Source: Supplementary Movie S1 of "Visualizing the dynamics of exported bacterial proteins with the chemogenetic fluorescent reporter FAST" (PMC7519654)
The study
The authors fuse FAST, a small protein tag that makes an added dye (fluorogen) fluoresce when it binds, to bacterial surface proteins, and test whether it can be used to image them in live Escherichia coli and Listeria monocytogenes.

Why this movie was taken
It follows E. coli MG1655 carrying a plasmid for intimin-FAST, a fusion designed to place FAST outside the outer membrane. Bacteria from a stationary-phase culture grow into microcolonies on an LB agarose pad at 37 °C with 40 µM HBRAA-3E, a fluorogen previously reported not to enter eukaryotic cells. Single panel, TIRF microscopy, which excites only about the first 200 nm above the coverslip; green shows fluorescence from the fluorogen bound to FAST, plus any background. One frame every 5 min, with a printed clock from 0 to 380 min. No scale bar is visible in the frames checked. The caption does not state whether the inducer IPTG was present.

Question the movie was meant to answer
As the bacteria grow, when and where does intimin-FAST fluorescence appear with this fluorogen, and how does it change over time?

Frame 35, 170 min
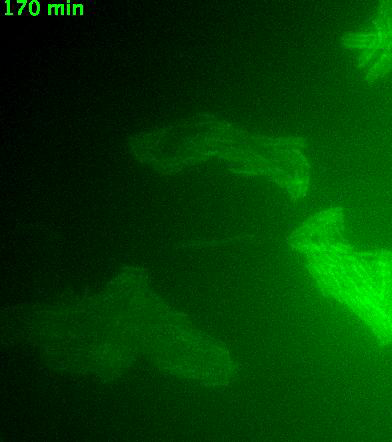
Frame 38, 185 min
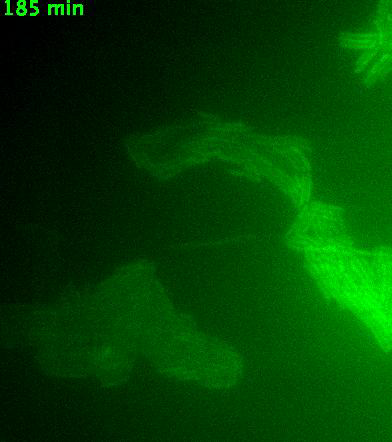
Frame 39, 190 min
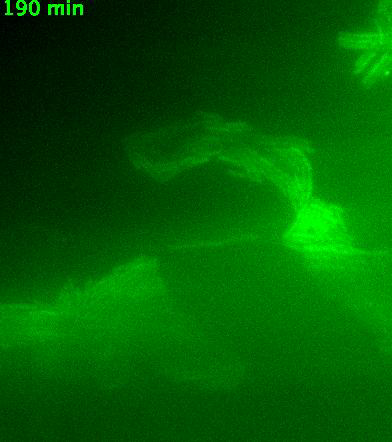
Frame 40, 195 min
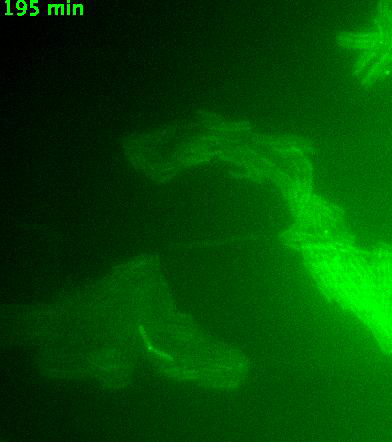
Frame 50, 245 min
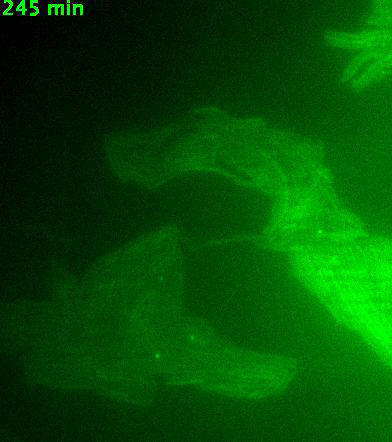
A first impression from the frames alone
A long, continuous row of cells lights up for one frame, then returns to the level of its neighbours, apparently twice in the same row. Seen: at 160 min a sharp arc far brighter than its neighbours runs along most of the central group. It is absent at 155 and 165-170 min. My notes record a longer winding line in much the same part at 255 min, faded by 260 min, with the rods still present in brightfield. Established: FAST binds its fluorogen reversibly and quickly, so a brief flare can report brief dye access rather than new protein. Inference: a transient rise in envelope permeability may let the poorly permeant HBRAA-3E reach a normally hidden pool of unexported or periplasmic fusion. If so, ordinary colony brightness shows only the dye-reachable part, and the flare exposes a hidden reserve. The sharp limits of the line suggest one filament sharing its cytoplasm. If it is several rods, they must have been permeabilised together. Brief contact with the glass is the main dull alternative, and the 160 min flare also falls within a shared optical step.

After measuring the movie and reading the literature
A long bacterium flashes twice and keeps growing
In one movie of growing E. coli, one very long bacterium lights up along its length in a single 5-minute frame, fades, keeps elongating and lights up again 95 minutes later, and a V-shaped cell or cell pair in another colony flashes once; whether a normally excluded dye briefly leaked in, or the cell briefly came nearer the glass, has not been tested.

First, what is missing: no data here separate a dye leak from a brief move toward the glass. That needs epifluorescence, and untagged and cytoplasmic-FAST colonies with this dye. The cause is therefore open.

The flare itself is real, and rare: 3 events in 2 objects in 1 movie. At 160 min a sharp arc lights one row in the central colony and is gone at 165 min; at 255 min a longer winding row does the same. The tracked row exceeds its flanks by 43 and 27 grey levels in those frames, and by -7 to +1 in all others tested. The detector adds one event that the first reader did not list, a V in the lower-left colony at 195 min, directly after a defocused frame.

Matched brightfield (S2) shows a long rod without visible septa under the arc. Optical flow carries that line onto the second flare (median 0.84 px) and back (0.66 px), so it is most likely one filament flaring twice. I did not run neighbouring rows as a control. It kept elongating: 143 px, then 204 px by flow or 233 px along the second flare, where another cell may have lit at the right end.

Brightfield contrast dips in the flare frame in 2 of 3 events, beyond every control (-4.65 against 0.81 +/- 0.81; -6.08 against -0.05 +/- 0.96). It does not dip in the third. Contrast was also already falling before the first flare, and 1 of 453 ordinary segments dips as far without flaring. After the first flare the row stays slightly dimmer than its neighbours. In the V, a bright focus is seen near the bend through frame 60.

The paper shows that HBRAA-3E is largely kept out of periplasm and cytoplasm, and says some intimin-FAST is periplasmic. A short leak reaching that pool is my best guess, at about 50%. Approach to the glass is close behind, at about 35%: a 1.5-2.5 fold rise needs only some 80-180 nm, and 2 of 3 flares fall near optical disturbances. Against it, one bent row changes alone, twice, and flare 2 has no optical step. A change in autofluorescence or dye chemistry also remains.

Three permeant-dye movies showed no similar flare, a weak negative. The text read does not mention flashes; Fig S5 is a colony mean. The nearest work opened is electrical spiking in E. coli seen with voltage dyes. What is left as new is the row-long, repeated flare with an impermeant fluorogen.

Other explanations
1. Brief approach of that cell to the glass, about 35%. For: TIRF depth is about 200 nm, so a 1.5-2.5x rise needs only some 80-180 nm (my arithmetic); 2 of 3 flares lie at optical changes; a height change might also alter brightfield contrast. Against: one bent row changes alone among packed neighbours, twice; flare 2 has no optical step (background 39, 41, 42). The absence of BF-TIRF correlation in 453 ordinary segments (rho -0.02) is only weak evidence, because it does not include a known height change.
2. Change in autofluorescence, cytoplasmic pH or dye binding to something other than FAST, about 9%. Not excluded: no untagged HBRAA-3E movie.
3. New synthesis or export burst, about 2%: gone next frame.
4. Death or lysis, about 2%: the filament elongates afterwards; not tested for the V.
5. Splice, compression or display rescaling, about 2%: the flare matches a brightfield row and its neighbours do not flare.
Separate question: one filament or several rods. No gap is visible on the main arc, without a membrane stain; the V may be two sisters, and an extra cell may have lit at the right end of flare 2.

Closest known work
Nearest opened besides the source: PMC11928028 (passages opened). It reports blue-light-triggered membrane-potential transients in E. coli with ThT and cites Kralj 2011 and Bruni & Kralj 2020 for seconds-long single-cell voltage spikes (those two not opened). Same: reversible single-cell fluorescence transients in lit E. coli. Differs: voltage dyes, not an impermeant fluorogen with a surface fusion. Left as new: a row-long flare with an impermeant fluorogen, twice in one elongating filament.
PMC7519654 (source, opened): shows the dye's exclusion; does not describe flares.
Not opened, abstract openings only: PMC12669030 (porin permeability controlled by periplasmic ions); PMC8406135 (heterogeneous PMF loss under protonophore); PMC12663178 (cavitation-induced PI uptake).
Seven searches were possible within the budget or fewer were made; I made six, of open PMC titles and abstracts only, so absence from print is weakly established.

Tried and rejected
Growth arrest at the flare: length 143, 142, 143 px in frames 33-35, but neighbouring rows slow too. Flare width to separate envelope from cytoplasm: FWHM 5.5, 8.5 and 6 px, too near row pitch. Brightfield dip as a universal mark: fails in 1 of 3 events and occurs once without a flare. V-path strain: flow there gives shrinkage in every frame, so it is not used. S3 as detector control: swamped by a step at frame 38 and by moving foci; viewed crops show rods that stay bright over several frames.

